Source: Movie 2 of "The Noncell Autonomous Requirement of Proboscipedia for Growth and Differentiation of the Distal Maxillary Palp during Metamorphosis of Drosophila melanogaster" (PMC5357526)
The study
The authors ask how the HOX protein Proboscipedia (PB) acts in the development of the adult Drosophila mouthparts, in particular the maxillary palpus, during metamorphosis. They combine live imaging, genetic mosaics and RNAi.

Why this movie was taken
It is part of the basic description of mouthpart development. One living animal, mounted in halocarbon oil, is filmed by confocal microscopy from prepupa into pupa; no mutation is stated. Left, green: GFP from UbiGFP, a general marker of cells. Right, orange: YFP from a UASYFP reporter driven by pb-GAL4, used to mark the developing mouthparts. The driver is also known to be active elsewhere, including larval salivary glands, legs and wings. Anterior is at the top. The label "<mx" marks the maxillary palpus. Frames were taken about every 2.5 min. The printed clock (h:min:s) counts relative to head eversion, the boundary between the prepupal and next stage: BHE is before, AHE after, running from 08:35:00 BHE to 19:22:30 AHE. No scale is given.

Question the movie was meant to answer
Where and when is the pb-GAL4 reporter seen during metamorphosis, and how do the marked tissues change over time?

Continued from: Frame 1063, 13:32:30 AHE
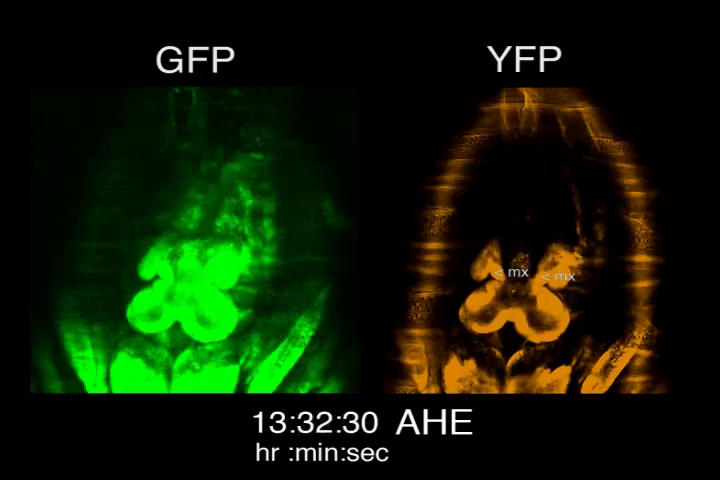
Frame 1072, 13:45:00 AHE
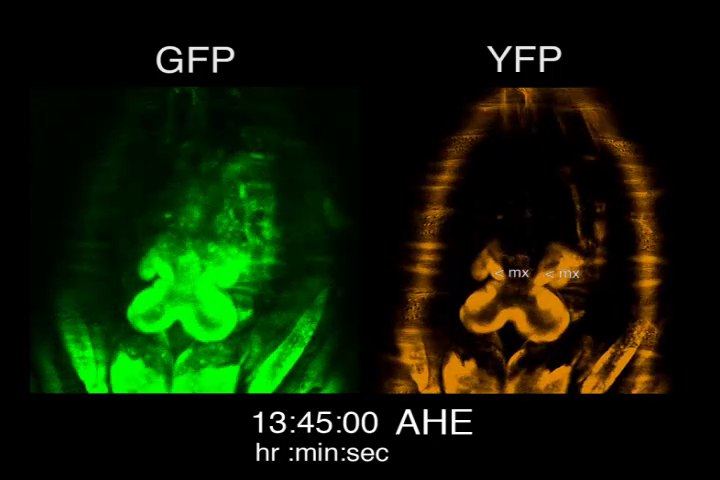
The pupa's mouthparts keep their arrangement over these 12 minutes, and most of the apparent change comes from seeing them at a different depth. Within five minutes both maxillary palps lose YFP, the labial rims thin around larger dim centres, and the case outline changes too. The palps then largely recover, too fast for reporter loss and resynthesis, while the labial centres stay wider. The labial lobes are therefore probably folded or hollow epithelia whose apparent wall thickness depends on the section, so I gave too much weight to their shrinking dim centres as evidence of compaction.

The new section shows two roughly parallel YFP-positive strands ahead of one palp more clearly, within UbiGFP-positive granular tissue, and fine lines beside that palp's base. Tracheae, fat-body strings or folds of separating pupal cuticle are possible; their one-sidedness argues for tilt. The cleft between palp and labial lobe persists across both sections, which supports a real tissue boundary.

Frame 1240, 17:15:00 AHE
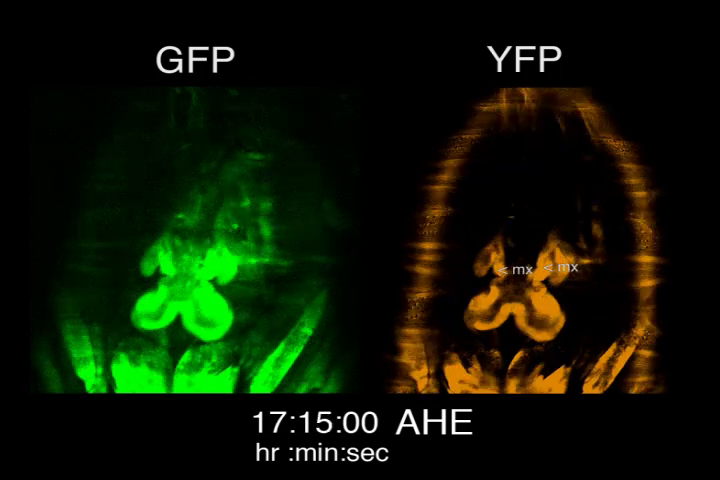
The pupa is slowly tightening its mouthparts into narrower, better separated organs. The labial lobes draw in by about 15% in overall width, mostly between about 14:15 and 15:30 AHE, continuing the narrowing of the previous hours; after about 16:10 the width hardly changes. They stay narrow at the end, when thin rims and the lateral strands come back into view, so a changed section alone explains this poorly. My earlier compaction reading therefore regains support from outer width, though not from the dim centres.

Both maxillary palps become slimmer and more tapered. The second, previously broad and ragged, gains a smoother outer edge and a deeper cleft from its labial lobe, with a small pleat at the remaining medial bridge. Dark lengthwise streaks within the palps suggest a fold or lumen. Epithelial narrowing, probably by cell-shape change and rearrangement, would fit this pace.

UbiGFP tissue between the palps thins anteriorly as the YFP cluster there disappears, opening a clearer midline gap. A small YFP-positive spot ahead brightens near 15:30, then fades; it could be debris or a wandering cell.

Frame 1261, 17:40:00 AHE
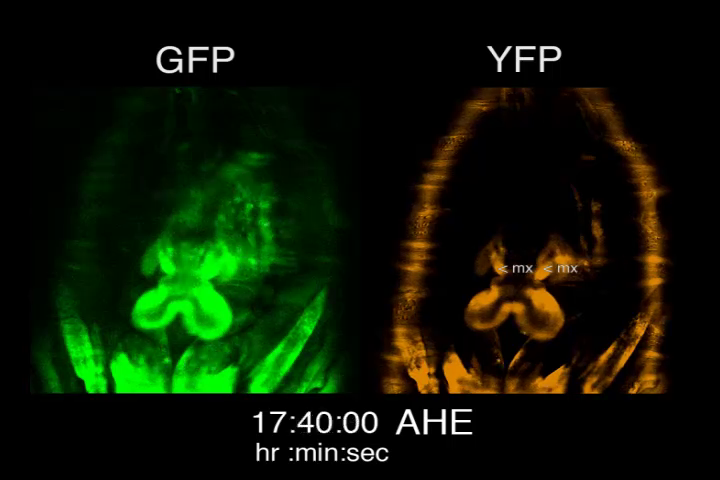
The pupa's mouthparts hold their arrangement over these 25 minutes, and most of the change is probably a slow shift in depth that exposes different layers of them. Both maxillary palps dim, especially the outer part of the first, mostly between about 17:20 and 17:30 AHE. UbiGFP weakens there too, while granular tissue and YFP-positive strands beside the second palp become clearer. This opposite behaviour argues against general bleaching or driver shutdown, although bleed-through limits comparison between the two channels.

The labial lobes keep their outer width while their rims thin around broader dim centres, supporting folded or hollow epithelia and showing that the narrowing of the preceding hours is lasting. The palps stay separated from them by clefts.

Behind the proboscis, the probable leg bases show thin YFP-positive edges reaching forward almost to the labial lobes, perhaps epithelium cut in section. The widening gap I described earlier therefore partly reflected these edges lying out of view, rather than the tissues moving apart.

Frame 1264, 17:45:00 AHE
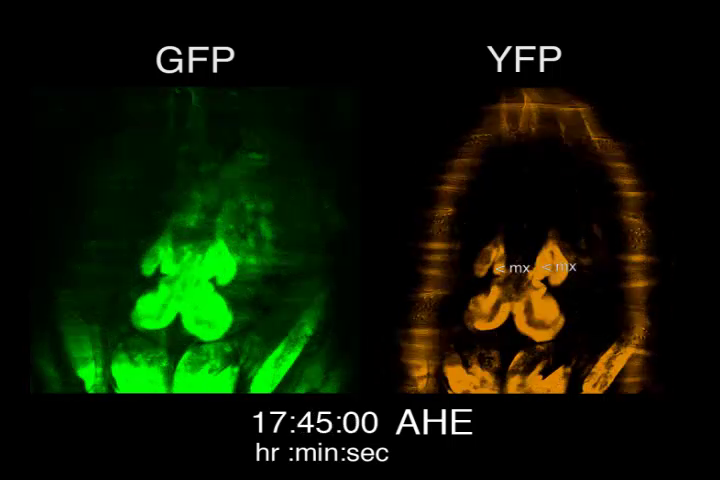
The pupa's mouthparts have probably not remodelled in these five minutes; a sudden change of depth, by refocusing or a small body movement, now shows their architecture more clearly. Palps, labial lobes, leg bases and the front of the case all change together, while the lateral strands nearly vanish. Both maxillary palps regain YFP, confirming that their earlier dimming was not driver shutdown.

The second palp is now a compact, pointed lobe with a free rear outer corner, joined medially to its labial lobe by a pleated YFP-positive neck. The ragged signal that broadened it before was therefore probably neighbouring or out-of-focus tissue. The first keeps a dim centre, consistent with a fold or lumen.

Each labial lobe shows a dark curved band between a bright outer rim and a YFP-positive core. This suggests epithelium folded around a narrow space, so my simpler picture of lobes with dim, hollow centres needs correcting. The leg bases lose their thin forward edges and appear as blunt, granular lobes, again too fast for growth.

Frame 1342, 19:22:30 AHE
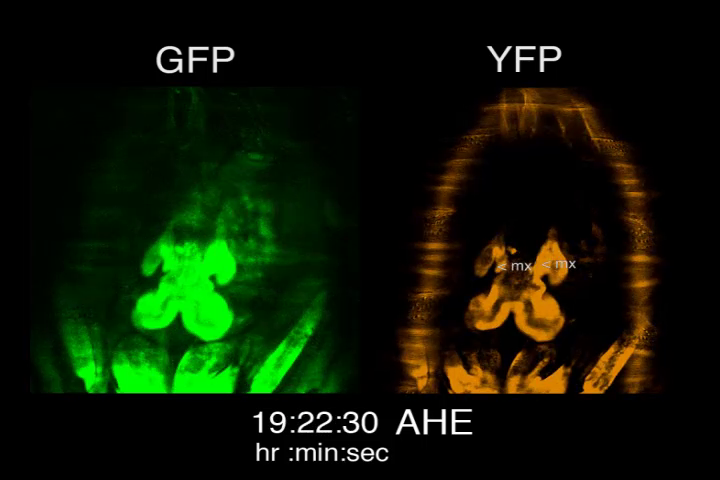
The pupa's mouthparts have reached a relatively stable arrangement: over more than an hour and a half, both maxillary palps keep their tapered shapes and their clefts from the labial lobes. Any remodelling is now slow compared with the earlier folding, and these external forms are still well short of adult organs.

The labial lobes gradually show a more continuous YFP-positive band arching across the midline, with a wider rear notch. The dark curved bands inside them persist, which supports folded epithelium around narrow spaces rather than a passing focus effect. Slight reshaping or tilt could explain the wider notch.

Small YFP-positive spots appear briefly, between palps and labial lobes near 18:47 AHE, then beside the first palp at the end. These may be blood cells or debris, but they cannot be linked as one moving cell. A flank appendage becomes mottled, probably from sectioning. Lasting palp and labial YFP shows reporter persistence, not necessarily continuing pb-GAL4 activity.

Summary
A fly prepupa builds its adult mouthparts inside a fixed case, first by moving tissue mechanically and then by slow epithelial shaping. From 08:35 BHE, pb-GAL4-driven YFP is strongest in two intact larval organs, almost certainly salivary glands, which slide backward before and while thoracic appendages, probably wings, extend along the flanks (about 5:45 to 1:40 BHE). From about 1:35 BHE cups and glands, then flank lobes, move headward; at 00:05 BHE the body pulls back, and the head everts within about five minutes. Muscle contraction, blood pressure and a moving gas bubble drive this in other work on flies, but none is visible here.

Both maxillary palps are labelled by 00:02:30 AHE. Two bright medial lobes, probably salivary glands pushed into the head, disappear between about 2 and 7 h AHE. By 7:37 the palps are rounded lobes; by 11:07 the probable labial tissue forms two lobes joined at the midline. Clefts separate palps from labial lobes by 13:32. The labial lobes narrow by more than a quarter between about 10 and 16 h, while the palps slim. Afterwards the arrangement is nearly stable to 19:22:30, apart from depth shifts.

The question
The movie answers this partly. Before eversion, YFP marks the glands (08:35 BHE), then flank appendages and anterior cups (01:10 BHE), but no palp can be identified. It marks both palps and probable proboscis tissue from 00:02:30 AHE, plus probable legs and wings (00:10 AHE). The brightest head signal in the first hours is probably gland rather than mouthpart. Palps and labial lobes stay labelled while they round up, separate and narrow (7:37, 11:07, 13:32, 19:22:30 AHE).

After eversion, location and shape change are clear. Onset is not: YFP present immediately implies earlier driver activity, but the cups cannot be traced into palps. In other work a pb-GAL4 reporter also labels salivary glands, brain and labial discs, and marks a broad proboscis band from just before eversion, with separate palp domains from about 9 h after it (PMC8580299). Stable YFP, bleed-through and changing depth prevent reading current pb-GAL4 activity, or PB protein, from brightness.

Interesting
1. The bright medial lobes vanish one after the other, by about 5:17 and 7:02 AHE, while neighbouring palps stay labelled. They are probably salivary glands pushed into the head and then destroyed: in another animal of this study the labelled glands can be followed into the head at eversion, and they fade over similar hours. I am fairly confident of the identity, less so of the death, because depth change could mimic loss. A gland-specific marker with a caspase sensor, filmed as full stacks, would test this, as would blocking gland death.

2. Internal organs move headward from about 1:35 BHE, well before the whole body retracts at 00:05 BHE. Labelled glands also advance over the last two hours or so before eversion in another animal of this study. Eversion may therefore have separate preparatory and retraction phases. The movements are clear, but their cause is not. Imaging muscle calcium alongside the gas bubble, or silencing motor neurons, would test it.

3. The labial lobes keep their width until about 9 h AHE, then lose more than a quarter of it between about 10 and 16 h, and stop, as the palps slim. This could be coordinated epithelial narrowing, perhaps linked to detachment from pupal cuticle. My confidence in the narrowing is moderate, since it is gradual and outlasts the section shifts; its cause is a guess. Membrane-marked stacks with cell tracking, and myosin knockdown in these tissues, would test it.

